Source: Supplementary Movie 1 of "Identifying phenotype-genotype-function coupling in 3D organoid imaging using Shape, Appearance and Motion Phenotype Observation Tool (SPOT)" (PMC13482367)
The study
The authors build software that measures the shape, appearance and motion of organoids in live-cell videos, and test it on simulated, mouse and human organoids under drug, genetic and culture-medium changes.

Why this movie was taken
It shows example wells from a drug screen on non-cancerous, patient-derived duodenum organoids, grown in Matrigel for 6 days before treatment. Imaging is label-free. Each frame is a 2D extended-focus projection of 11 planes 100 µm apart, taken hourly for 5 days (clock 0 to 120 h). Nine labelled panels: top, DMSO (control), cisplatin 6 µM, oxaliplatin 20 µM, mitomycin C 0.03 µM; bottom, 5-fluorouracil 20 µM, gefitinib 0.5 µM, irinotecan 5 µM, docetaxel 12.5 nM, epirubicin 4.5 µM. The series is shown three times: registered video, then detection boxes with tracking, then final filtered outlines. Colours are software overlays, not stains; white dots mark current organoid centroids. The scale bar length is not stated for the movie.

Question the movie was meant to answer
How do organoid size, shape, darkness and movement change over time in each treatment, and how well does the software follow individual organoids?

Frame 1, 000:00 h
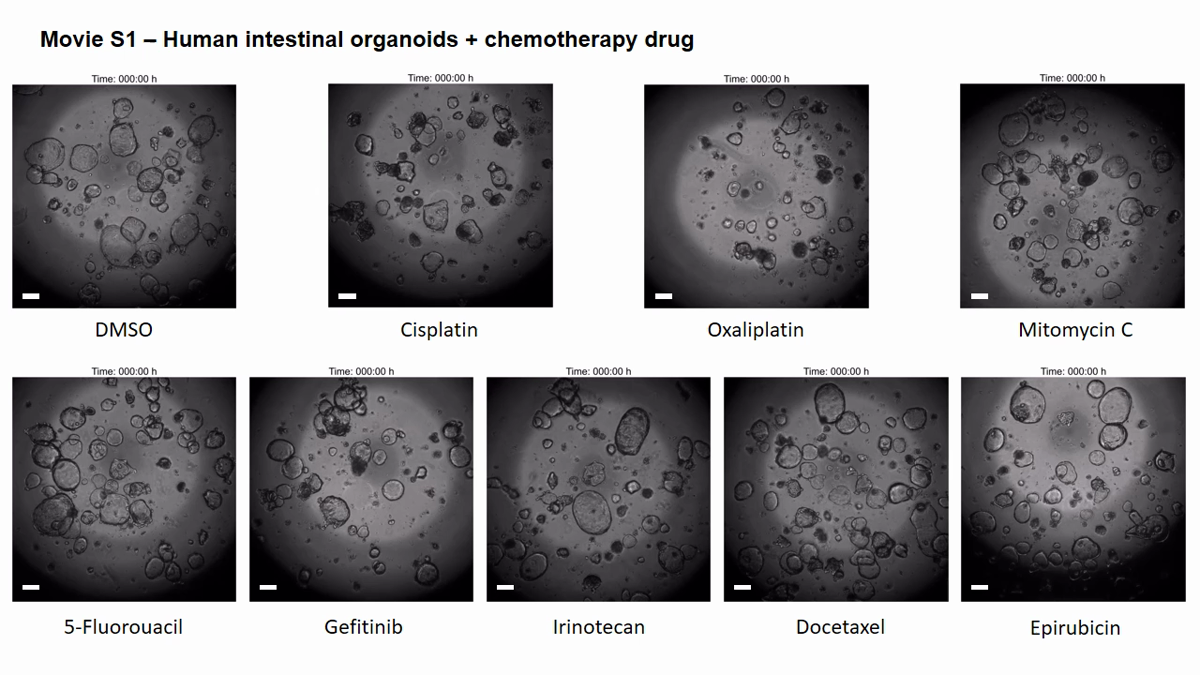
Each organoid is a patient-derived duodenal epithelium growing in Matrigel, normally a single cell layer sealed by junctions around a lumen. In such cultures, dividing stem and progenitor cells, sustained by Wnt and EGF-type signals, enlarge the wall. Ion and water transport inflates the lumen, and dying cells are shed, often into it. Size therefore reflects both proliferation and fluid balance.

The drugs challenge different parts of this system. Cisplatin, oxaliplatin and mitomycin C crosslink DNA, 5-fluorouracil starves cells of thymidylate and corrupts RNA, irinotecan (once converted to SN-38) and epirubicin poison topoisomerases I and II, docetaxel freezes microtubules, and gefitinib blocks EGFR signalling.

After six days of growth, every well holds a mixed population. Many organoids are clear, rounded cysts with thin, sharp walls, as in DMSO and 5-fluorouracil, suggesting an intact barrier holding luminal fluid. Others are small spheres, probably younger or slower growing. Some are dark, crumpled or clustered, notably in cisplatin and gefitinib; these scatter more light, probably because they are dense, collapsed or packed with dead cells. Because DMSO contains some too, and this is time zero, they represent baseline variation rather than a drug response. Touching outlines may lie at different depths, since the image is a projection.

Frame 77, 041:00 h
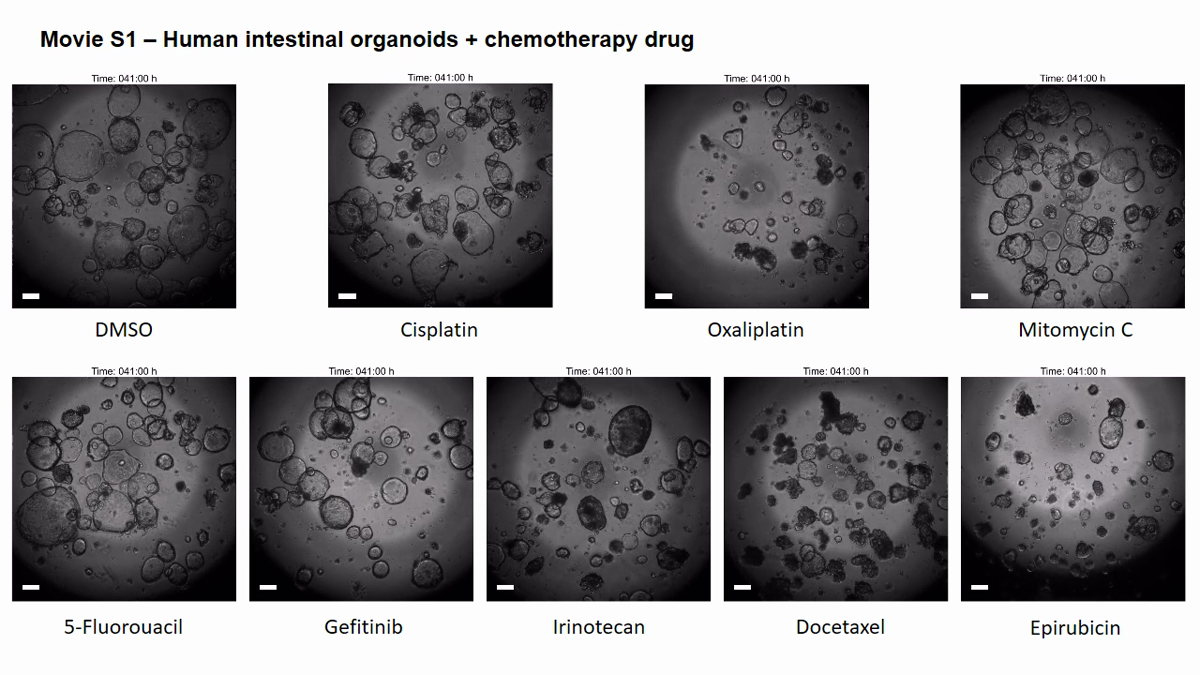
By 41 h lumens fill slowly and empty suddenly, in DMSO as well as drug wells, and treatments differ in whether the wall recovers afterwards. One upper DMSO cyst loses nearly half its projected area by 3 h, regrows to twice its starting area by 32 h and drops again at 36–38 h. A lower one halves and refills. Pancreas and cholangiocarcinoma organoids show similar size oscillations, modelled as rupture of an overstretched wall (PMC7903752), so deflation alone isn't a drug effect.

Many cysts in cisplatin, mitomycin C, 5-fluorouracil and gefitinib enlarge, though cisplatin's central cyst loses over half its area at 28–30 h. Inflation can continue without division, so this doesn't show that those drugs fail to block proliferation. Most oxaliplatin organoids grow little without collapsing, which suggests arrest. Oxaliplatin inhibits ribosomal RNA synthesis in lung cancer cells more than cisplatin does (PMC8131322), but its dose here is also higher.

Docetaxel cysts darken from about 11 h, turn ragged and crumple into dense masses, probably as mitosis fails. Epirubicin cysts shrink by 22 h; one then re-expands. Irinotecan acts later: its central cyst shrinks by 3 h, swells until 28 h, then collapses and darkens, while its upper neighbour wrinkles, refills and darkens. Prodrug conversion and S-phase dependence could explain the delay.

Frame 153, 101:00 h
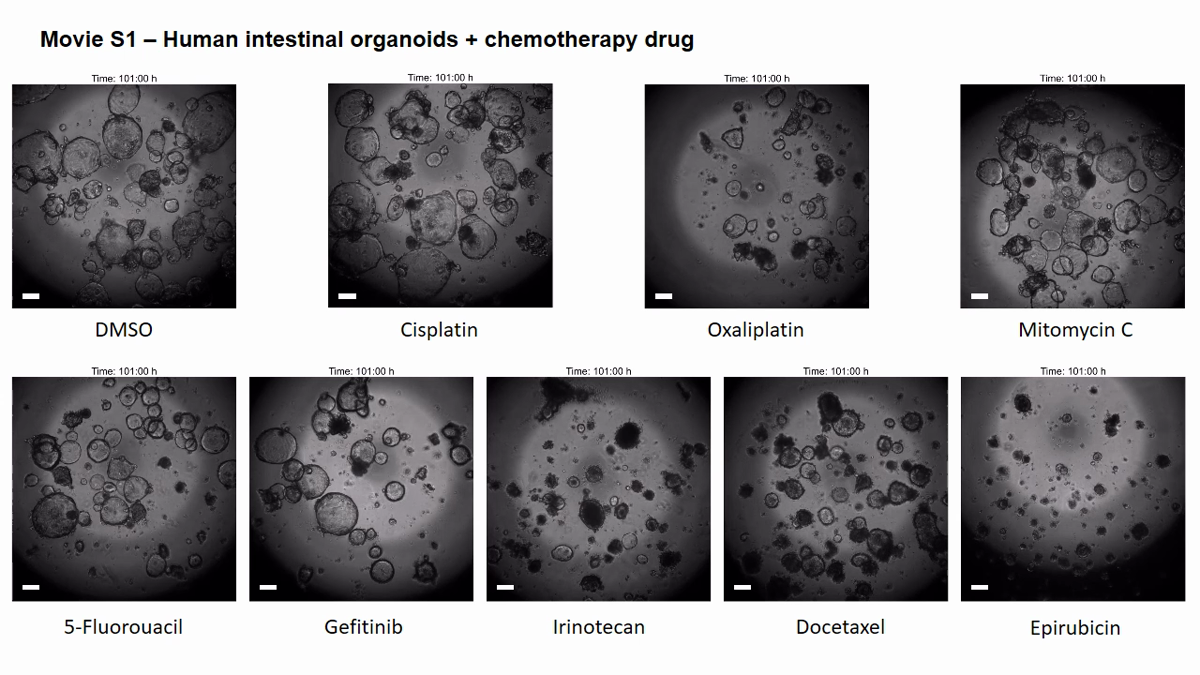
Refilling after collapse separates the treatments: many epithelia regain their lumens, epirubicin's do not and irinotecan's manage it only partly. Upper and lower DMSO cysts lose volume within an hour or two and swell again over many hours, which fits leak and resealing better than steady crowding or starvation. Cisplatin's central cyst stays buckled to about 63 h, refills by 80 h, halves by 82 h and refills again. Mitomycin C's upper cyst refills by about 60 h and collapses near 98 h. In 5-fluorouracil, the large lower cyst halves at 72–74 h and stays small.

Docetaxel's pale organoid beside the dense mass re-expands by 50 h and survives two further collapses, at 66–69 and 85–88 h. The mass itself swells from about 57 h while its core pales, so some wall cells probably resealed and resumed fluid transport, perhaps after slipping out of mitotic arrest.

Epirubicin's re-expanded organoid collapses at 47–50 h and stays dark. Irinotecan's upper cyst turns opaque and loses extent in steps, each refill weaker than the last, though a few small clear cysts survive.

Cisplatin and gefitinib retain large cysts. Oxaliplatin organoids remain mostly small, but the largest clear one collapses abruptly at 87–88 h.

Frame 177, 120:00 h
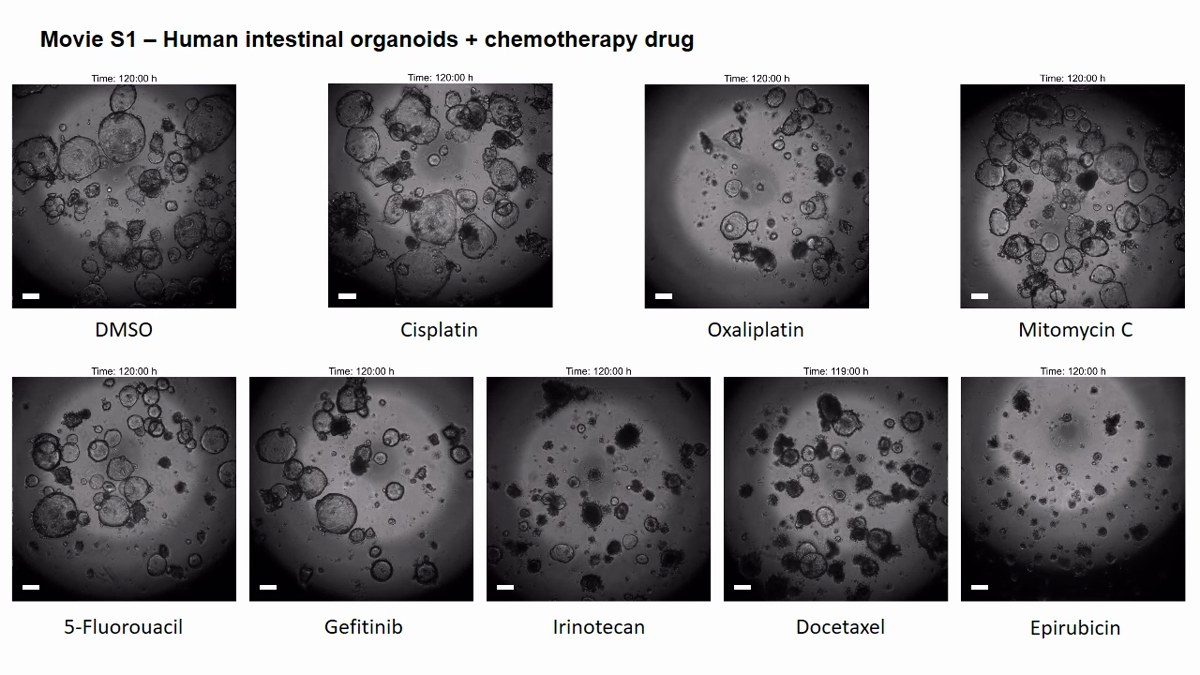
Failed epithelia have settled into a slow late phase, but individual cysts still lose their lumens suddenly in treatments that had looked tolerant. In cisplatin, a large cyst at the well's edge is broad at 107 h and dark and crumpled by 109 h, while its neighbours stay inflated. In gefitinib, the clear cyst beside a dark body contracts at 117–118 h but keeps a pale interior; it did the same at 3 h and refilled, so this need not be death. Collapse within about two hours points to a leak rather than a gradual fall in secretion. A DMSO cyst also shrinks sharply at 115–117 h, so the drug need not be the cause.

Oxaliplatin is not uniformly static: one clear cyst enlarges from about 101 h, while another shrinks and darkens at 99–104 h. Some drug-exposed epithelia therefore still hold and pump fluid, which doesn't require renewed division.

Irinotecan's central mass compacts further, and epirubicin's remnants barely change, showing no recovery. Docetaxel retains rounded, pale-centred organoids through its last frame at 119 h, supporting lasting survival of some sealed epithelia, though not proof that they are dividing.

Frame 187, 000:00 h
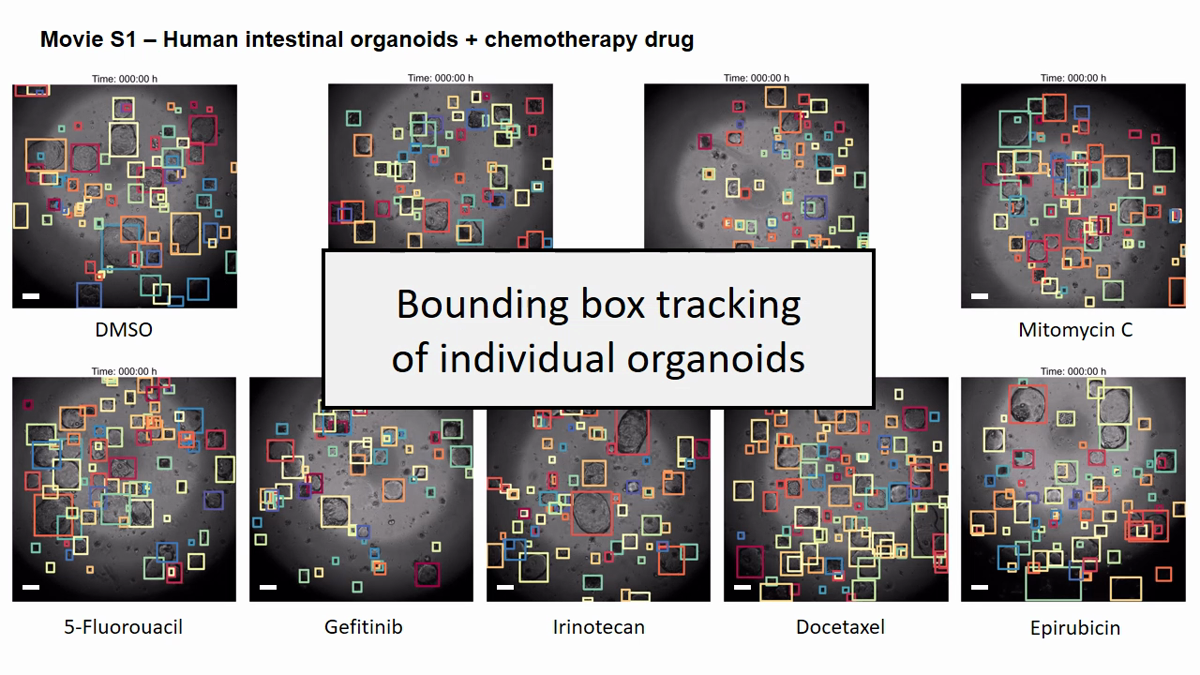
The organoids have not recovered: the series restarts at 0 h, so these are the same untreated-looking epithelia before the drugs had acted, now boxed as individuals. Setting this start against the 120 h endpoint shows that early inflation does not predict survival. Epirubicin and irinotecan begin with some of the largest clear cysts and end as small or dense remnants, whereas cisplatin begins with mostly modest organoids and ends with several greatly expanded cysts. A large, fluid-filled lumen probably offers little protection once wall cells die and junctions fail.

Because the wells start with different mixtures of sizes, each organoid is best judged against its own starting state, which is what tracking allows. A box records extent, not whether cell division or fluid built it. Nested boxes, as in cisplatin and mitomycin C, could enclose organoids overlapping in depth, true contacts or duplicate detections, so they don't by themselves show fusion or budding.

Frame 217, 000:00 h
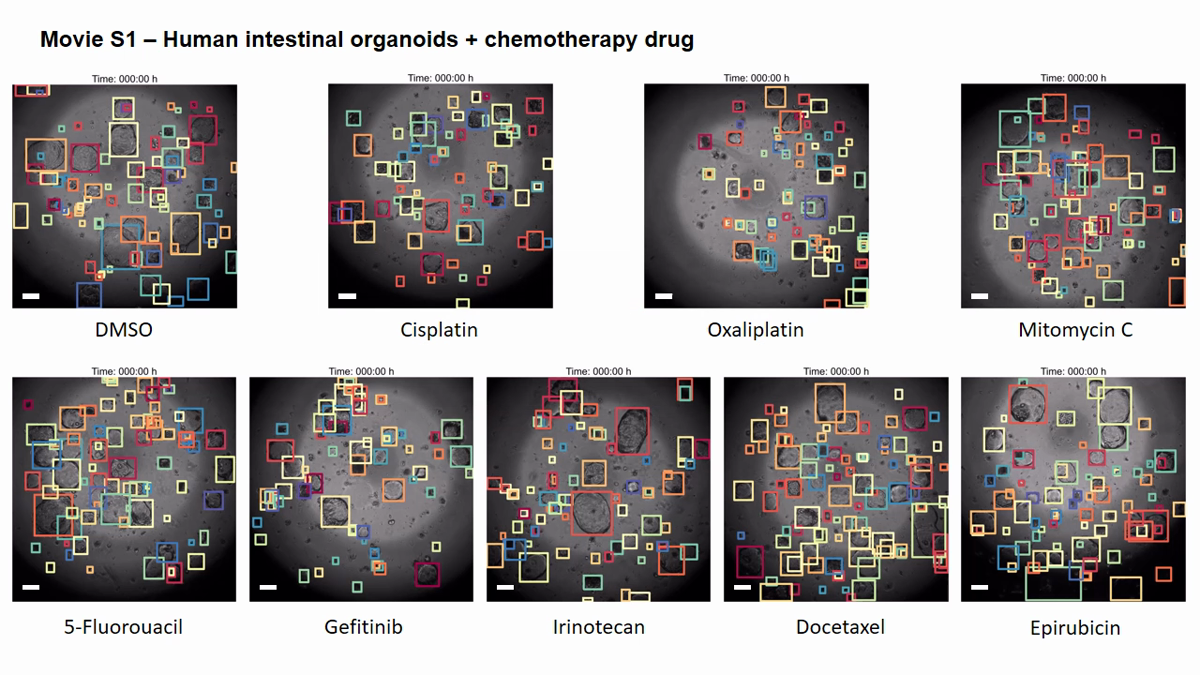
The organoids have not changed: the clock still reads 0 h, and every epithelium visible before keeps the same size and outline. No growth, collapse or drug response can be read from this interval.

The fully uncovered wells do add to the baseline. One of epirubicin's largest cysts already holds a dark mass against one side of its otherwise clear interior, probably shed dead cells or a thickened patch of wall, although a second organoid at another depth could look the same in projection. In irinotecan, one large cyst is darker and more textured than the clear central one, and crowded, dark organoids lie near the well's edge. Normal intestinal epithelium sheds cells as it renews, so some luminal debris is expected without drug. Later darkening therefore points to drug-induced death only where it exceeds that organoid's own starting state and what DMSO organoids show.

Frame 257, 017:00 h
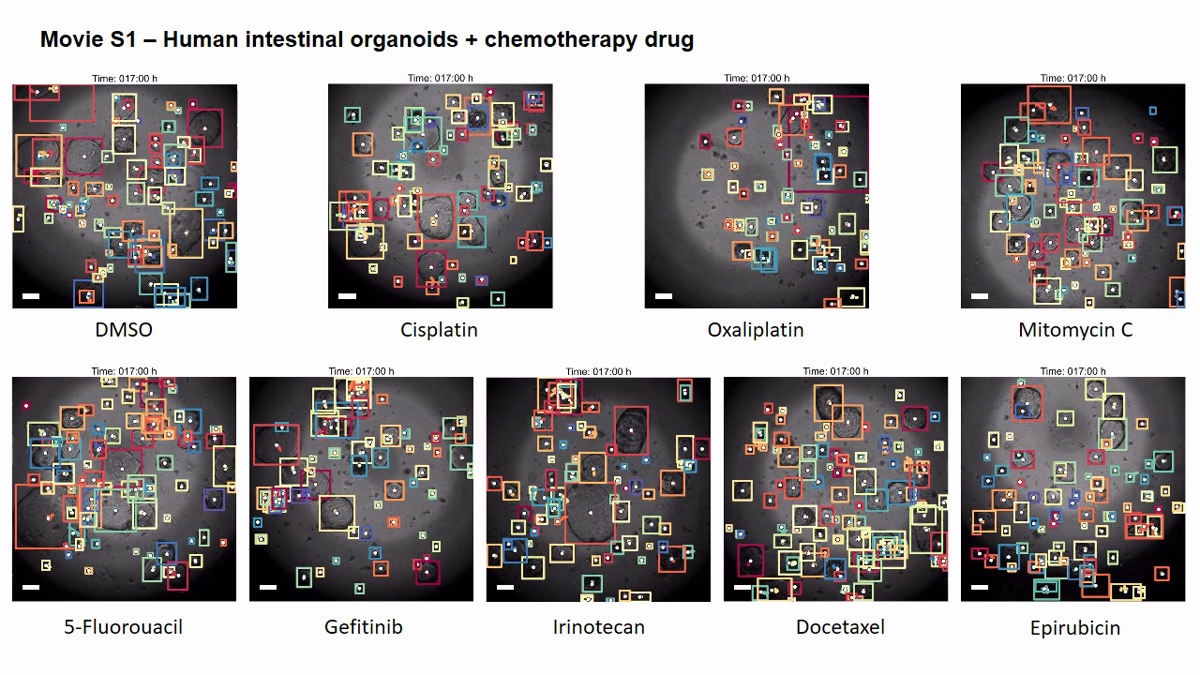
Within 17 h, fluid-filled epithelia both lose and regain their lumens, before most drug damage is visible. Irinotecan's clear central cyst loses over a third of its area by 3 h, recovers by 9 h and is nearly half larger than at the start by 16 h. Its wall must have resealed, and secretion probably continues while SN-38 damage accumulates; drug-altered ion transport could also contribute. Its darker neighbour shrinks and wrinkles by 3 h and is only beginning to refill. Cisplatin's central cyst and two 5-fluorouracil cysts expand.

Epirubicin's large upper cysts hold or swell until about 9 h, then shrink. Docetaxel's uppermost cyst swells by about a third until 6 h, then loses that gain as it darkens and turns irregular, so volume loss and wall disruption begin together.

In mitomycin C, a large cyst still inflated at 15 h is less than half that size by 19 h, with a thickened wall and a clear interior, which suggests rapid deflation without death of the whole wall. Several DMSO cysts contract too, some to half their area, so lumen loss alone isn't drug-specific.

Most isolated organoids stay in place, consistent with Matrigel anchorage. Oversized new boxes in oxaliplatin and DMSO don't show growth, since they enclose mostly empty gel.

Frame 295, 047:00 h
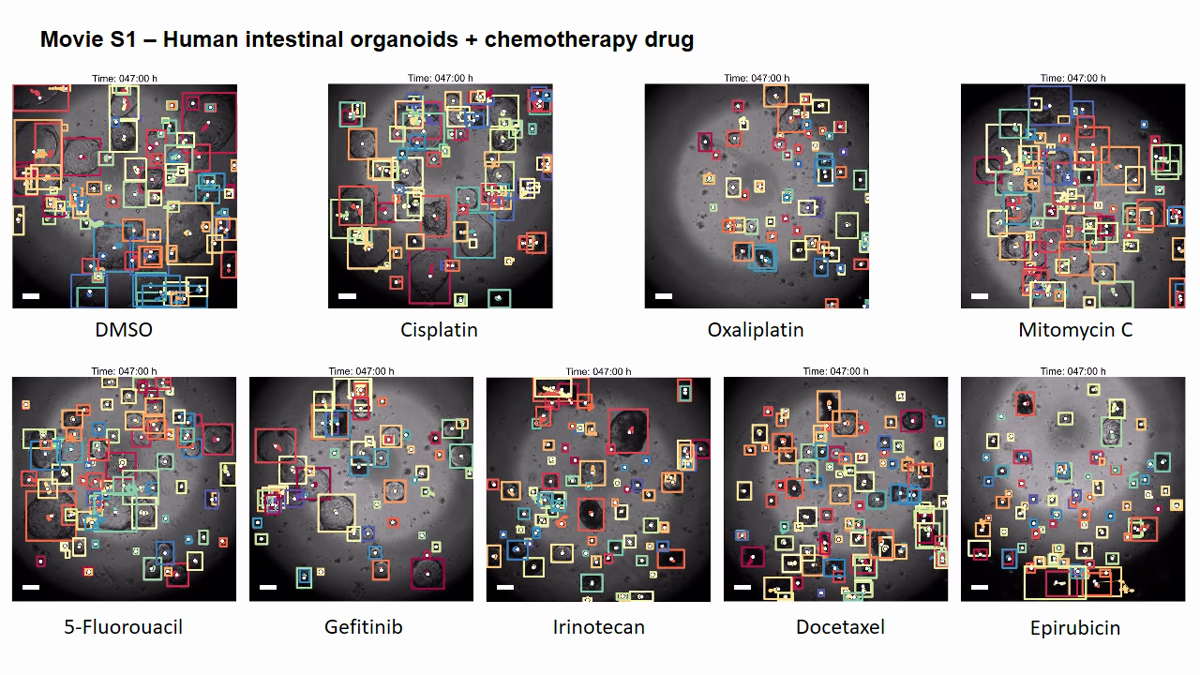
Irinotecan's epithelia now fail by two routes. The central cyst stays inflated to 28 h, is shrinking by 31 h and wrinkled by 34 h, and becomes a compact dark mass only by about 44–47 h, so fluid loss precedes most of the darkening. Collapse within hours, after more than a day of holding fluid, suggests that SN-38 damage built up until wall cells or junctions gave way. Its upper neighbour rounds up and enlarges to 28 h, then darkens as its extent falls in steps, probably as dying cells accumulate within a boundary that still partly resists collapse.

Docetaxel's uppermost organoid stays moderately broad to 25 h and crumples by about 32 h. In epirubicin, one upper cyst shrinks into a dark remnant, whereas another partly refills after 22 h, suggesting a resealed wall, though not renewed division.

Cisplatin's central cyst expands to 28 h and loses over half its area by 30 h, while the cysts below and beside it enlarge, so neighbours differ under the same dose. DMSO shows the same contrast without drug: its upper cyst drops sharply at 36–38 h as a collapsed lower one refills. Mitomycin C and gefitinib also contain expanding cysts. Most oxaliplatin organoids change little. Epirubicin's wide edge boxes group dark bodies rather than showing growth.

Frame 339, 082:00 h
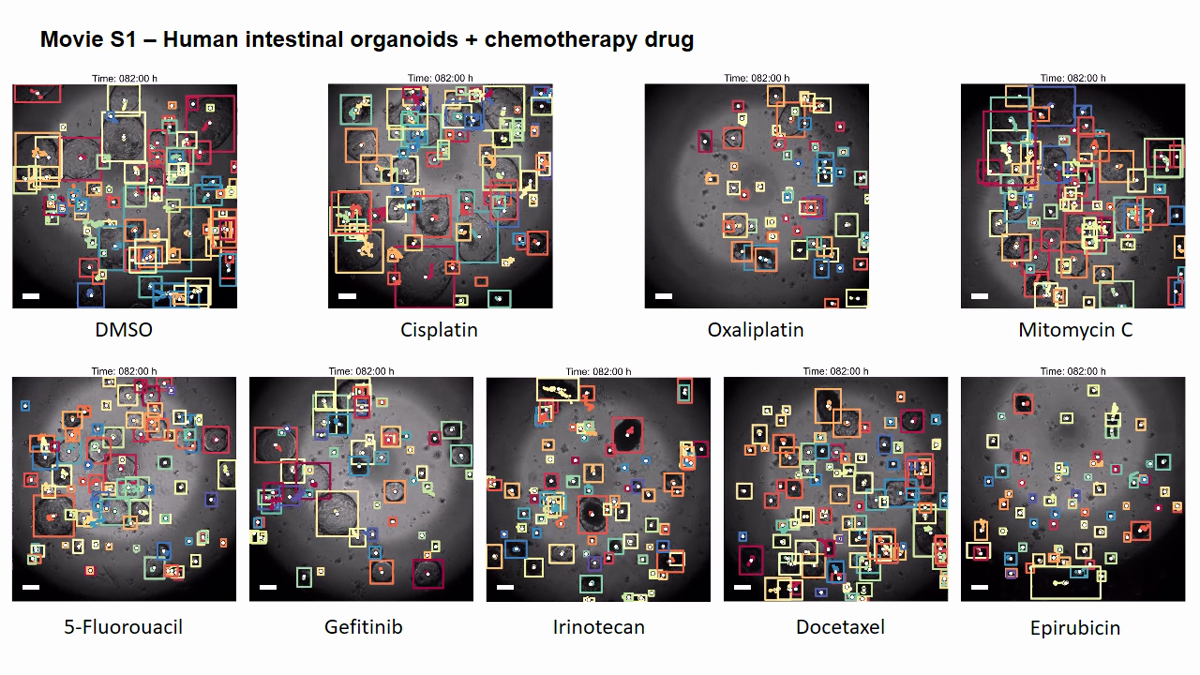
Failing and surviving epithelia both empty abruptly in this interval, but only some refill. Epirubicin's temporary recovery ends at 47–50 h: the refilled upper organoid, still broad and textured at 47 h, is small and dark by 52 h and never regains a lumen, probably because damaged cells kept dying until the wall leaked for good.

Irinotecan's opaque upper organoid drops at about 60 and 69 h and partly re-expands by 66 and 76 h before shrinking again. Its wall therefore still holds some fluid, and its loss isn't simple compaction. The dark central mass opens a clear rim between its core and wall at 69–82 h, so a thin layer of surviving cells may still be pumping around packed dead cells. Docetaxel's uppermost mass doubles its area by 76 h and pales as it swells, supporting fluid entry. Its pale neighbour collapses at 66–69 h and refills by 79 h.

5-Fluorouracil's large lower cyst halves at 72–74 h, pointing to a leak rather than slow loss of cells. Cisplatin's central cyst refills to 80 h and drops by 82 h. Cisplatin's lower cyst and gefitinib's central cyst expand, and one upper DMSO cyst regrows despite a setback near 69 h. Oxaliplatin organoids mostly remain small, so suppressed growth and wall failure remain distinct outcomes.

